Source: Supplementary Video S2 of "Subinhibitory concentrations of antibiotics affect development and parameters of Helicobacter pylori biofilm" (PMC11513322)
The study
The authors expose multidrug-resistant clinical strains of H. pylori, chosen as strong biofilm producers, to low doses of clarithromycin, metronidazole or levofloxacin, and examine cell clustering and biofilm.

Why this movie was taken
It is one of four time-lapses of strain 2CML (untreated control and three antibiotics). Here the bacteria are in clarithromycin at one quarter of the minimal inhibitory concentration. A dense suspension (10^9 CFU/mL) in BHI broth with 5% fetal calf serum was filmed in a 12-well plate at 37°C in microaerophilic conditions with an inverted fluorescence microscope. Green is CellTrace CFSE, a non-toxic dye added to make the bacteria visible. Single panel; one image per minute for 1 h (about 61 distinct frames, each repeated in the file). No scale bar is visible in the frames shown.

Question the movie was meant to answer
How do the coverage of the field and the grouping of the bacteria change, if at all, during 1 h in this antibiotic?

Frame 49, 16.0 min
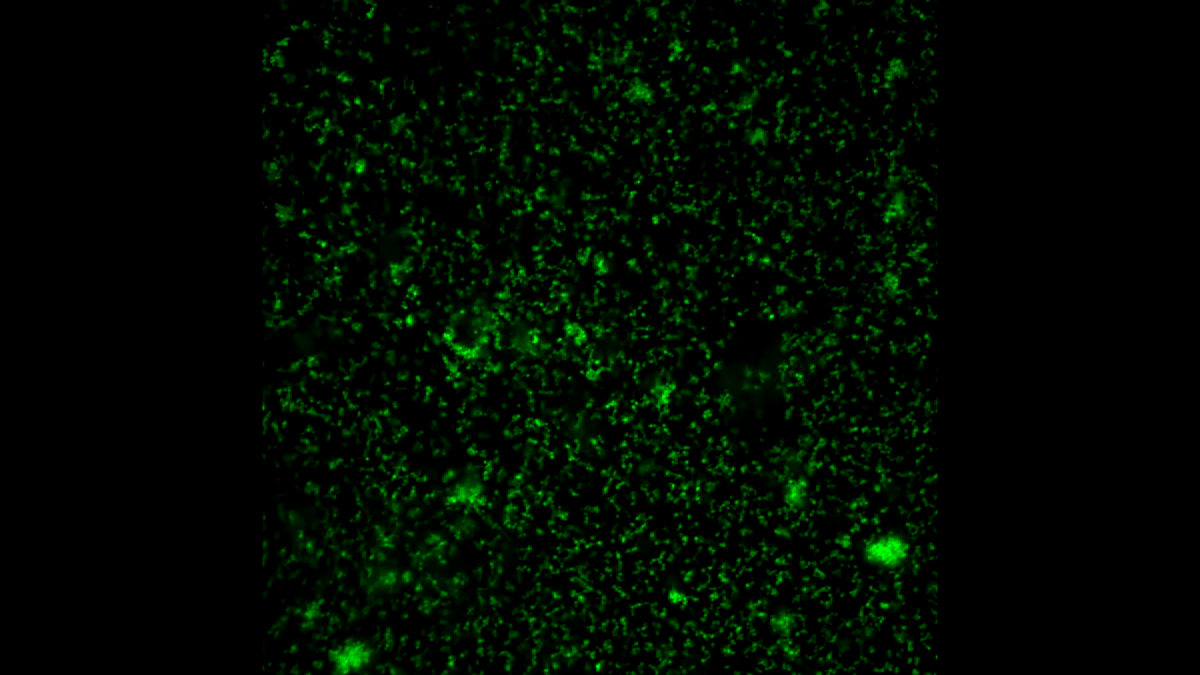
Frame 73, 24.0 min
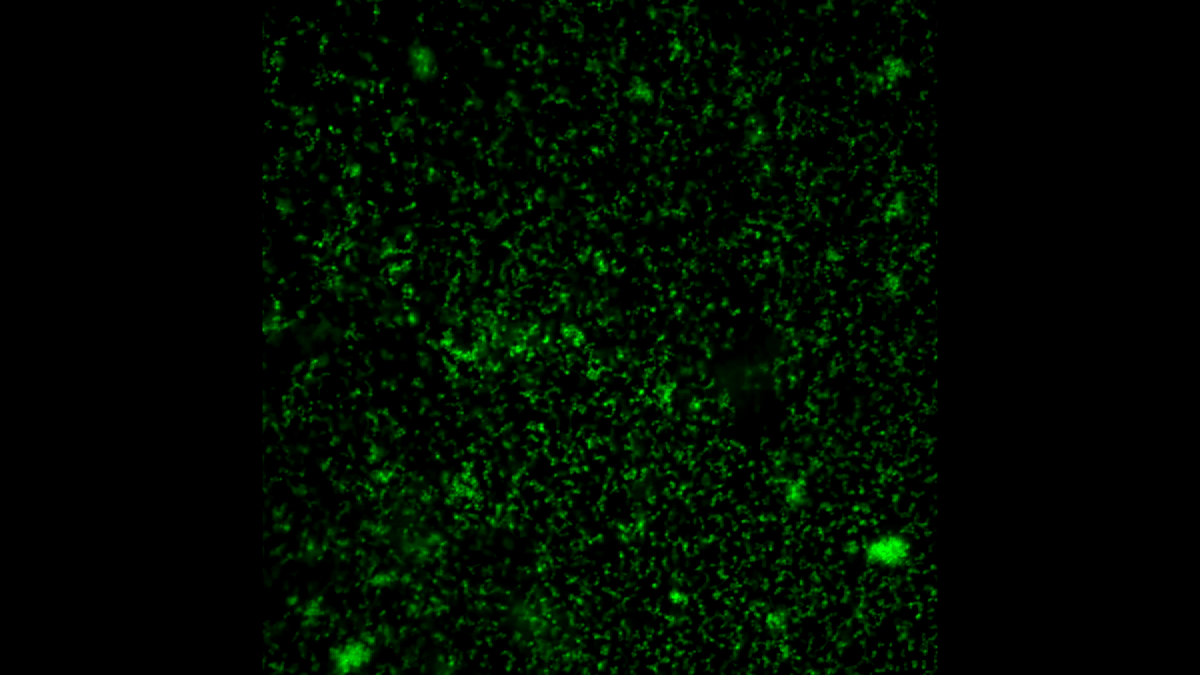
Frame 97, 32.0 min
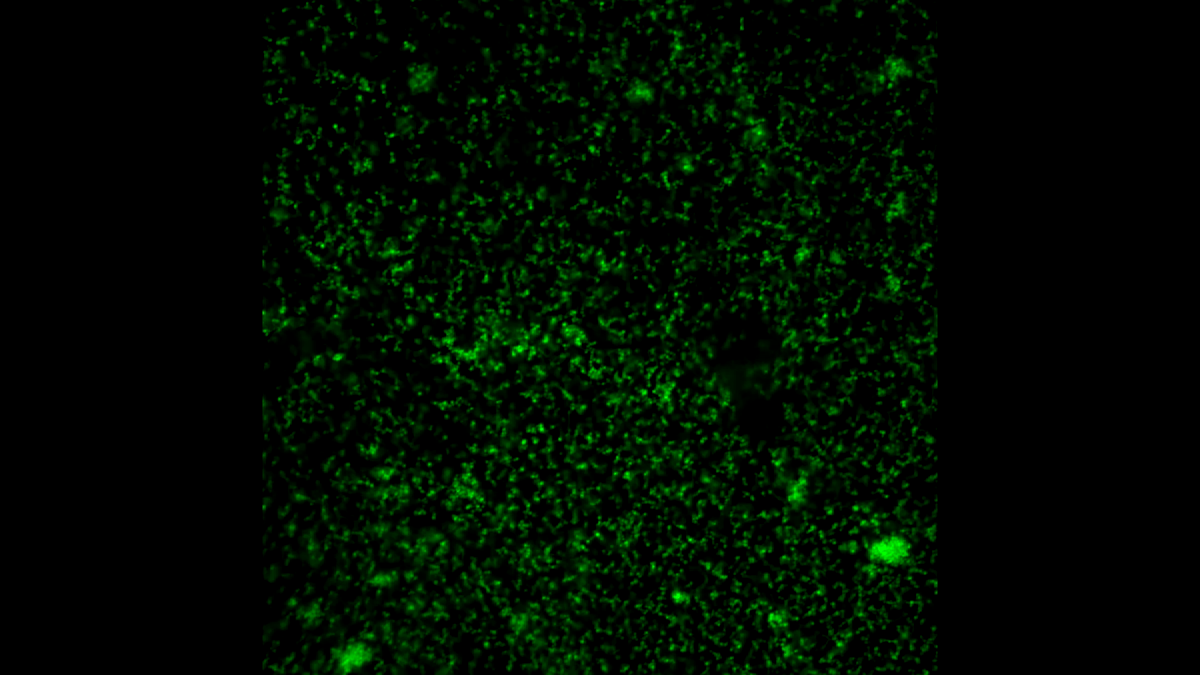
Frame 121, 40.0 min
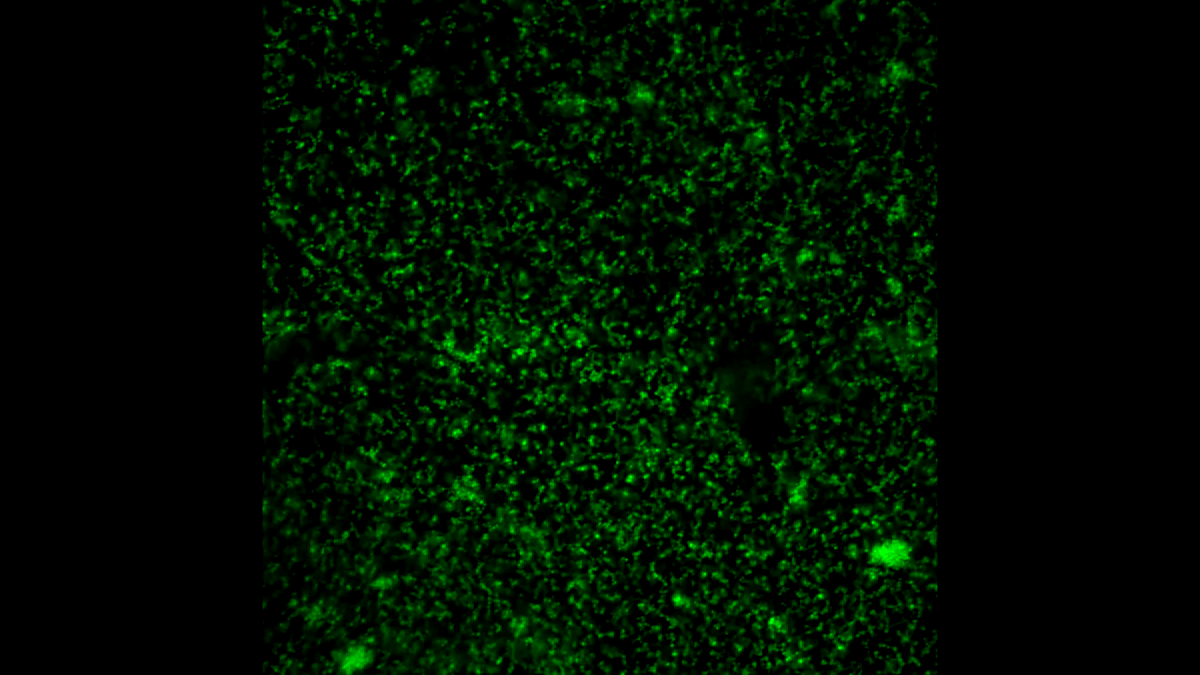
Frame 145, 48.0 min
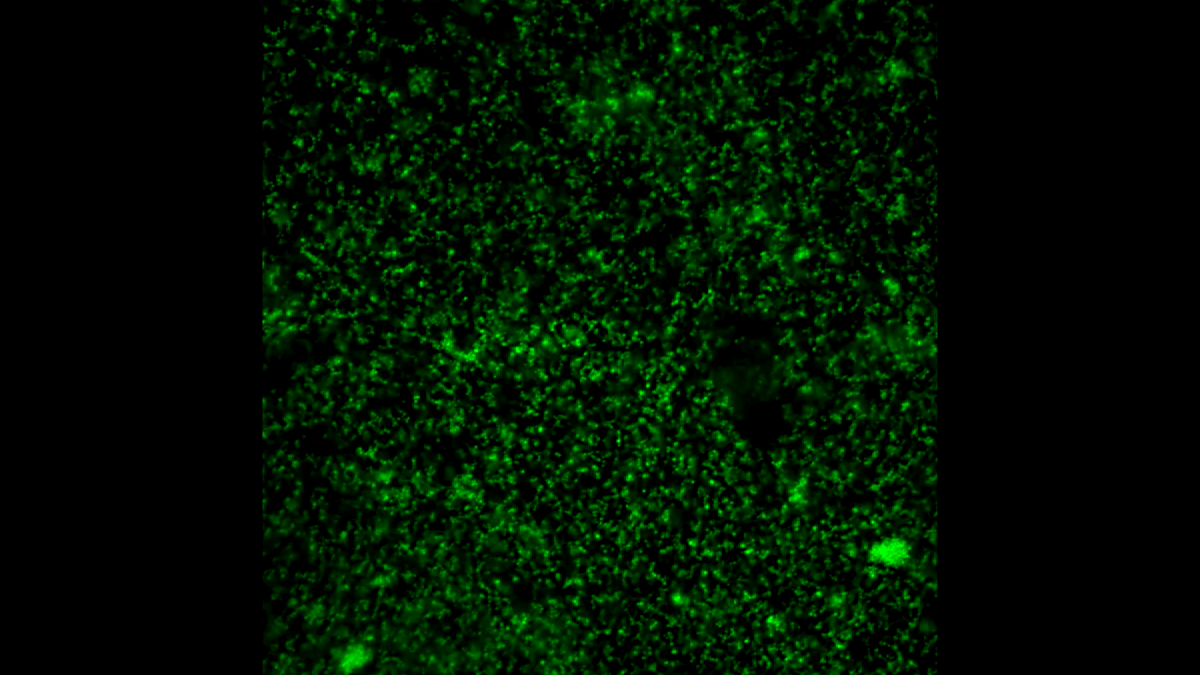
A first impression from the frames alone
A cell-excluding patch becomes evident abruptly at about 15-16 min, with blurred cells held in its middle, and stays empty for the rest of the hour. Seen: before about 14 min this area looks like ordinary sparse floor. By 16 min it is a dark patch whose middle cells are blurred while neighbours stay sharp. It then persists as a well-bounded teardrop while the surroundings fill. Inference: a fairly sudden onset fits an unlabelled object, gel fragment or microbubble arriving or swelling under the cells and lifting them, better than a fixed floor defect. Locally poor adhesion would not explain the blur. A non-fluorescent matrix or serum-protein patch that excludes cells is possible but speculative. Part of the apparent sharpening comes simply from the surroundings filling.

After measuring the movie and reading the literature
Bare patch did not appear at 15 minutes
One small spot of the dish stays free of bacteria for an hour, but it did not appear suddenly at 15-16 minutes: it was already hazy in its middle from the first image and sparser than its surroundings within about 4 minutes, and it stood out only as bacteria covered the floor around it.

The cause of this patch cannot be tested here: there is one colour, one focal plane and one example. What can be tested is when it began, and the reported onset at 15-16 min does not hold.

The patch is real. It has two lobes of about 2000 pixels each with a hazy band between them. At 50-60 min their coverage is below 0.01, while the emptiest of more than 17,000 overlapping placements elsewhere is 0.137.

It began earlier than reported. The upper lobe is unusually sparse from the first image. The lower lobe is ordinary for 0-3 min (8th-17th percentile) and unusually sparse from 4 min. The central haze is there from the first image: away from cells, 55% of the band is lit against 2.6% elsewhere, a level reached by 313 of 8980 placements; at 10-15 min it is 95%, reached by none.

Early sparseness alone is weak evidence, because settled cells stay and any late-empty area tends to have been sparse at first. So I asked whether equally sparse floor usually stays bare. It does not: of 1895 placements as sparse as the lower lobe over 0-3 min, none stayed as empty, and their median coverage reached 0.51; the same holds for 53 of 53 for the upper lobe. Something local limits infill well before 15 min.

The impression of a sudden start has two likely sources. The surroundings fill, and at 16 min the whole image brightens with the haze (r = 0.82). The step score is 5.0 in the patch and 4.6 in the field, against 9.2 for a clump that truly lands.

Part of the first account survives. The central cells start as sharp as others and end much blurrier, a drop matched by 3 of 1497 placements at 50-60 min, but by 224 of 1497 at 10-15 min. Slow lifting, or out-of-focus cells above them, would both do this.

Late bare patches occur in all 3 other movies, including the untreated one, so no clarithromycin effect can be claimed. The blurred two-lobed form is clear in none of them.

The paper prints the patch without comment (Figure 3E) and shows dark holes in other samples. The nearest paper describes spaces inside aggregates of the same strain by SEM, a different measurement.

Best reading: debris or a floor feature already in place, made visible by cells covering the floor around it. The absence of a 16-min event is well supported; the nature of the feature is inferred.

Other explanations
The probabilities below, with the 75% above, share out the cause of the patch. 1) Object or bubble arriving or swelling abruptly at 15-16 min (first reader): 4%. Against: earlier haze and sparseness, no private step. 2) Slow swelling or lifting during the hour, or arrival in the first 4 min: 10%. For: lower lobe ordinary at 0-3 min, and the late local blur (3 of 1497). Against: haze at 0 min; out-of-focus cells resting above the centre give the same blur. 3) Chance gap in settling: 5%. Late-empty areas tend to be early-sparse because settled cells stay (emptiest 1% of controls: early median 0.084 and 0.095 against 0.130), so early sparseness alone proves little; but 0 of 1895 equally sparse placements stayed this empty. 4) Focus tilt or slow defocus: 2% for the gap, since close neighbours stay sharp; it can add to the blur. 5) Cell-excluding matrix made by the bacteria: 2%; untested. 6) Clarithromycin effect: 1%; gaps occur in the untreated movie, though no gap-by-treatment test is possible with one movie per treatment. 7) Compression: 1%; may give the haze its blocky edges.

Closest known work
PMC11513322 (source, opened): prints the field and patch (Figure 3E) and holes in other samples, without description or timing. PMC8990135 (opened, passages) is the nearest: SEM of the same strain 2CML after 1 h, multilayer aggregates 'perforated by concentric spaces', likely foci for water channels. Same: cell-free spaces at 1 h. Differs: fixed samples, inside aggregates, no time course, no blurred cells, scale not compared. PMC6605025 (opened, passages): aggregates and non-aggregating cells settle by gravity, which supports infill by settling. Left as new: only the timing of one unexplained bare patch, which is not a biological finding.

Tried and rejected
Withdrawn from my first version: that both lobes were nearly empty from the first minutes (true of the upper lobe only; the lower is ordinary at 0-3 min), that choosing masks on late frames avoids selection (late-empty areas are early-sparse in general), and that the centre blurs unusually from about 10 min (unusual only late). Step tests on haze, brightness, sharpness and field with a landing clump as positive control: no step private to the patch at 16 min; the largest haze step score is at 51 min (5.4). Spot counts without drift correction: 4 in the patch and 4 in controls at 0 min, falling behind from about 4 min. Raw haze median: not discriminating (10%), replaced by haze away from cells. Relative-threshold void detector: too many small gaps.

